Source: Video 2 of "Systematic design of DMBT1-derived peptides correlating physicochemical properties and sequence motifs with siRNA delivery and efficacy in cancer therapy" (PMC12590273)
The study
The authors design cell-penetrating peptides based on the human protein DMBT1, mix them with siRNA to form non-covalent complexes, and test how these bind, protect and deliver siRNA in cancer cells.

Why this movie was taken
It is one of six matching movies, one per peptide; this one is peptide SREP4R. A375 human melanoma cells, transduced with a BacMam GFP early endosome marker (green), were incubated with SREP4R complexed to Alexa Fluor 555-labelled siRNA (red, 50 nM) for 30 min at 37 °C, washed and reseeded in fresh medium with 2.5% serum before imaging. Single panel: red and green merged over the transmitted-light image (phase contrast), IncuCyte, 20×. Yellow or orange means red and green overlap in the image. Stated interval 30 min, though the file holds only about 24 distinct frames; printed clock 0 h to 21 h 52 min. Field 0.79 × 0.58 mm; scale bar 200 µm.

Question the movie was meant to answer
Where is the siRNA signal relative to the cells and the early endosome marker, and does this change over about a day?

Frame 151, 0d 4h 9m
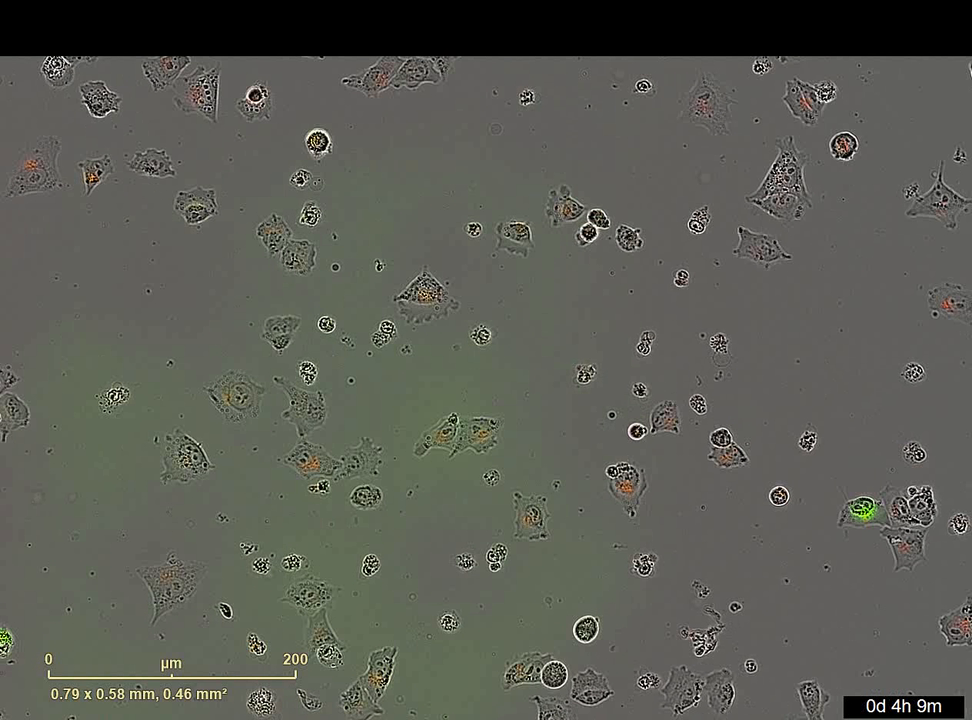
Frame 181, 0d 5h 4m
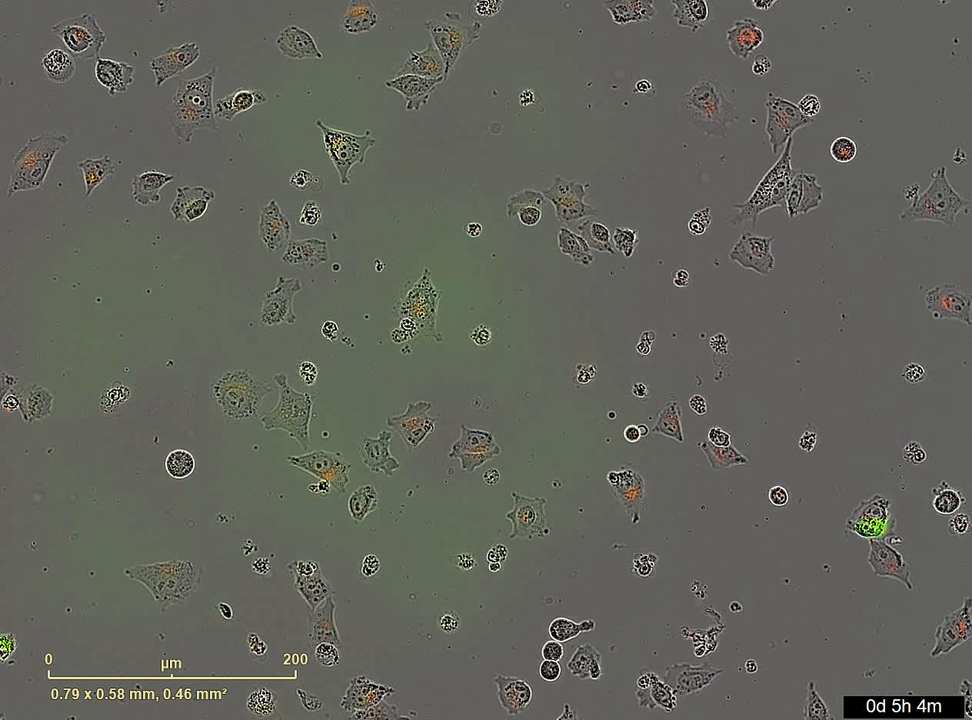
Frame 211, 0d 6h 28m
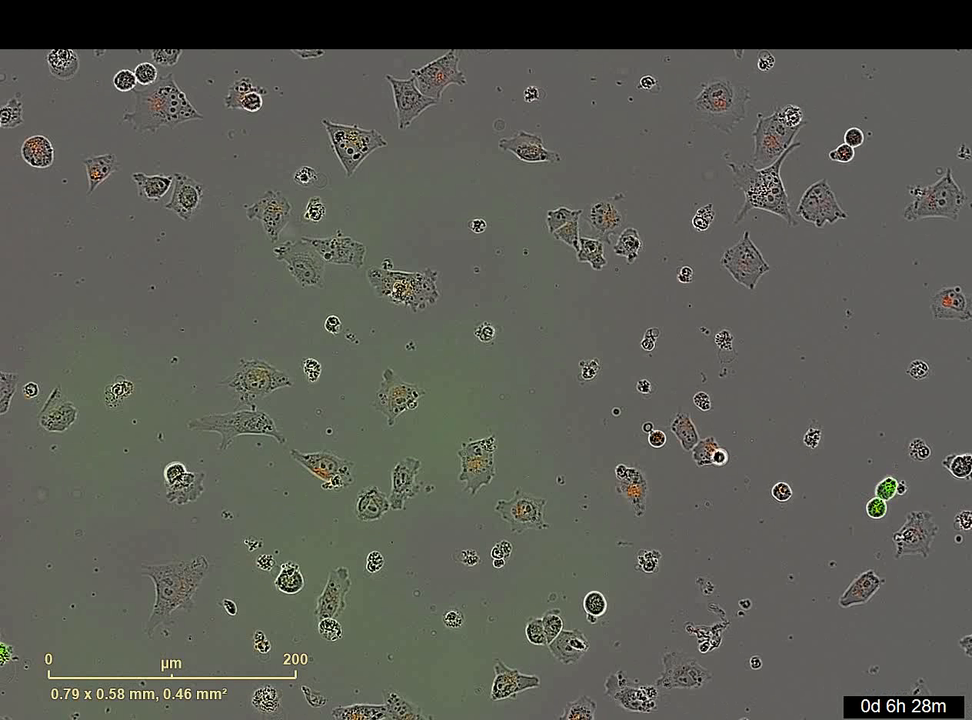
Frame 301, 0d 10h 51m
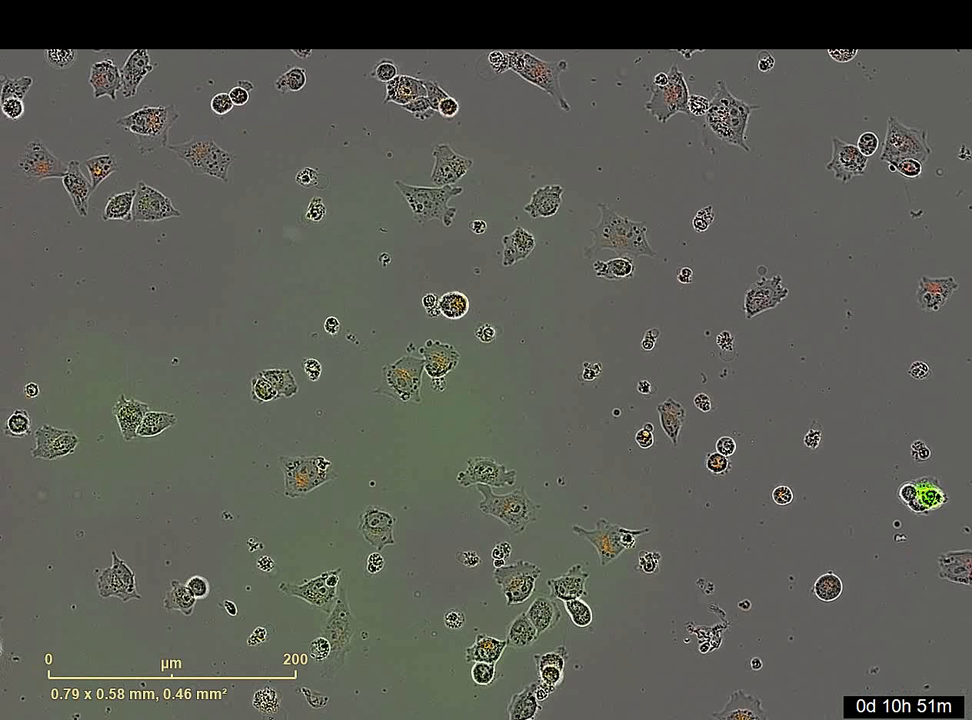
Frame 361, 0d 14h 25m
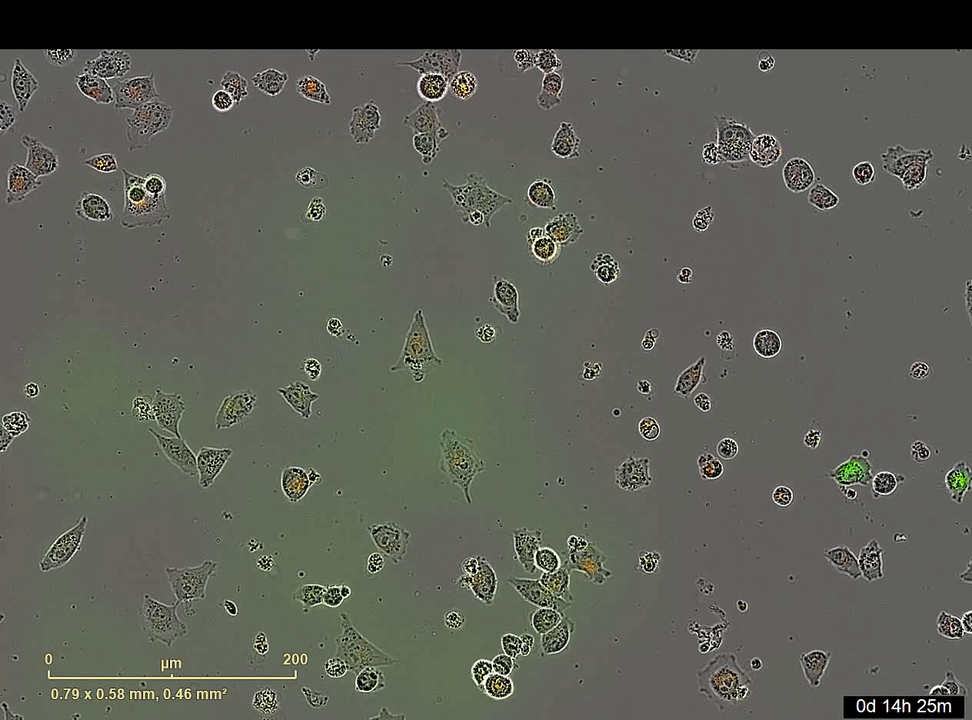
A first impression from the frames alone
A living melanoma cell appears to pick up a dead siRNA-bearing body and carry it through division. Frames: a small blebbed body with siRNA-channel signal stays in place from 0 h. A spread carrier reaches it by about 4-5 h. From 8 h 1 min a similar refractile granular body sits on that cell's margin and moves with it through 14 h 25 min, while the original spot no longer shows a separate body. The cell has become a touching pair at 15 h 51 min, and refractile granules lie at the daughters' shared border at 19 h. Inference: the cell adhered to or engulfed siRNA-loaded debris. If so, dead cells could act as a second siRNA source after washout, and some 'perinuclear vesicle' signal could be scavenged corpse material. The notes treat blebbed bodies only as bystanders.

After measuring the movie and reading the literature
Live melanoma cell drags debris into its division
In one event, a crawling melanoma cell touches a motionless lump that looks like a dead-cell remnant and carries it on its edge up to its own division and probably beyond, but the movie cannot show whether the lump is ever swallowed or gives the cell any siRNA.

What could not be tested comes first. There is no z-stack, membrane dye, death dye or untreated movie, so nothing here can prove swallowing, and the colour signal is too coarse to detect siRNA hand-over from so faint a body.

What is seen is one event in one cell. The movie holds 18 different images. A small two-lobed refractile body sits still within a pixel for five hours, like debris around it. A cell with a bright siRNA cluster crawls to it at 4-5 h. From 6 h 28 min, earlier than first reported, the body moves with the cell: right, up, then back as the cell rounds. Template matching follows it to 14 h 25 min, with the best place clear of the next best each time. At 15 h 51 min there are two daughters and the match is no longer decisive; granules outside the lower daughter at 16 h 41 min, and along the shared border from 19 h, are linked to it by eye.

Was it eaten? I infer not before division, because it projects beyond the rounded outline and keeps its contrast. Against that, some granules lie over the cell earlier, and nothing compact projects after 19 h. Later uptake stays open.

Was siRNA handed over? The body's tint is probable: reddest of 14 still bodies at two times, third at another, near zero in some frames. The carrier's red does not step up, but its scatter is as large as the body's whole signal, so this does not exclude transfer. It does show that this cell's cluster came before contact, so it was not scavenged from this body.

How common? In this movie's census, 2 of 14 still bodies left with a cell; others were touched and stayed. A doublet outside the census was also lifted and rode beside a rounded cell. Elsewhere, one clear pick-up was found in Video 6; Video 3 shows attached bodies but no complete event; Video 1 was not testable. No second case was followed through division. Bodies occasionally shift without visible contact. The Video 6 case, with another peptide, suggests pick-up is not peculiar to SREP4R; cause is untested.

The passages found in the paper do not mention it; Fig. 8, which shows this experiment, contains blebbed bodies without comment. Nearest known: melanoma lines, including A375M, engulf dead siblings. What remains new is one live record of a faintly tinted remnant carried into division: an ordinary behaviour in a new setting. Labelled corpses mixed with unlabelled cells, in z-stacks, would settle uptake.

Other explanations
(1) Engulfment (efferocytosis), by 22 h: about 0.3. A375M engulf dead siblings; against, it projects outside at 14:25. After 19 h undecided. (2) Body drifted off and granules are the cell's own: about 0.05 up to 14:25, clearly higher, perhaps 0.3, for the granules at 19-22 h. Bodies can shift without a visible cell: a doublet in Video 2 reoriented between 0:00 and 2:02, and one in Video 6 (y291 x431) moved before visible contact. (3) siRNA passed to the cell in useful amount: about 0.08. No rise was seen, but the measurement had no power to see a full transfer and no positive control. What it does show is that the carrier was bright before contact, and that the body's red is only about 6-16% of the carrier's. (4) Registration or splicing artefact: below 0.02.

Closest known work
Nearest: PMC10453162 (opened): twelve melanoma lines including A375M with heat-killed siblings; all engulf dead cells, A375M 3.8% adherent, 26.4% in suspension. Same: melanoma, A375-family line, dead-sibling target. Differs: fixed end-point counts of full engulfment, no siRNA; the passages read do not follow a corpse through division. What is left as new is only one live record of a faintly siRNA-tinted remnant carried into division. PMC3344932 (opened): fibroblasts engulf apoptotic carcinoma cells, with DNA transfer. PMC6839649 (opened): siRNA lipoplexes passed from macrophages to cancer cells; the donors are macrophage carriers, not corpses. Abstract openings only: PMC7864402 (non-professional phagocytosis and cell cycle), PMC6695441 (general in normal tissue lines), PMC2360754 (DNA via apoptotic bodies), PMC5505699 (mitosis-driven entosis).

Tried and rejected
Fixed-position R-G traces of the body were dominated by the arriving cell and green haze. No pick-up rate is claimed: the census found only 14 bodies in Video 2, misses many visible ones, and correlation also decays as bodies shrink; bodies inspected in Video 6 were chosen for falling correlation out of 15. The detector found no bodies in Video 3 although many are visible, and some hand-picked spots there missed their target. A dark inclusion kept by a dividing neighbour (10:51-15:51) was not accepted as an engulfed corpse: the link to the earlier body is broken by rounding and gaps of 1-2 h. The carrier red trace was first read as evidence against transfer; withdrawn, as its scatter equals the body's whole signal.

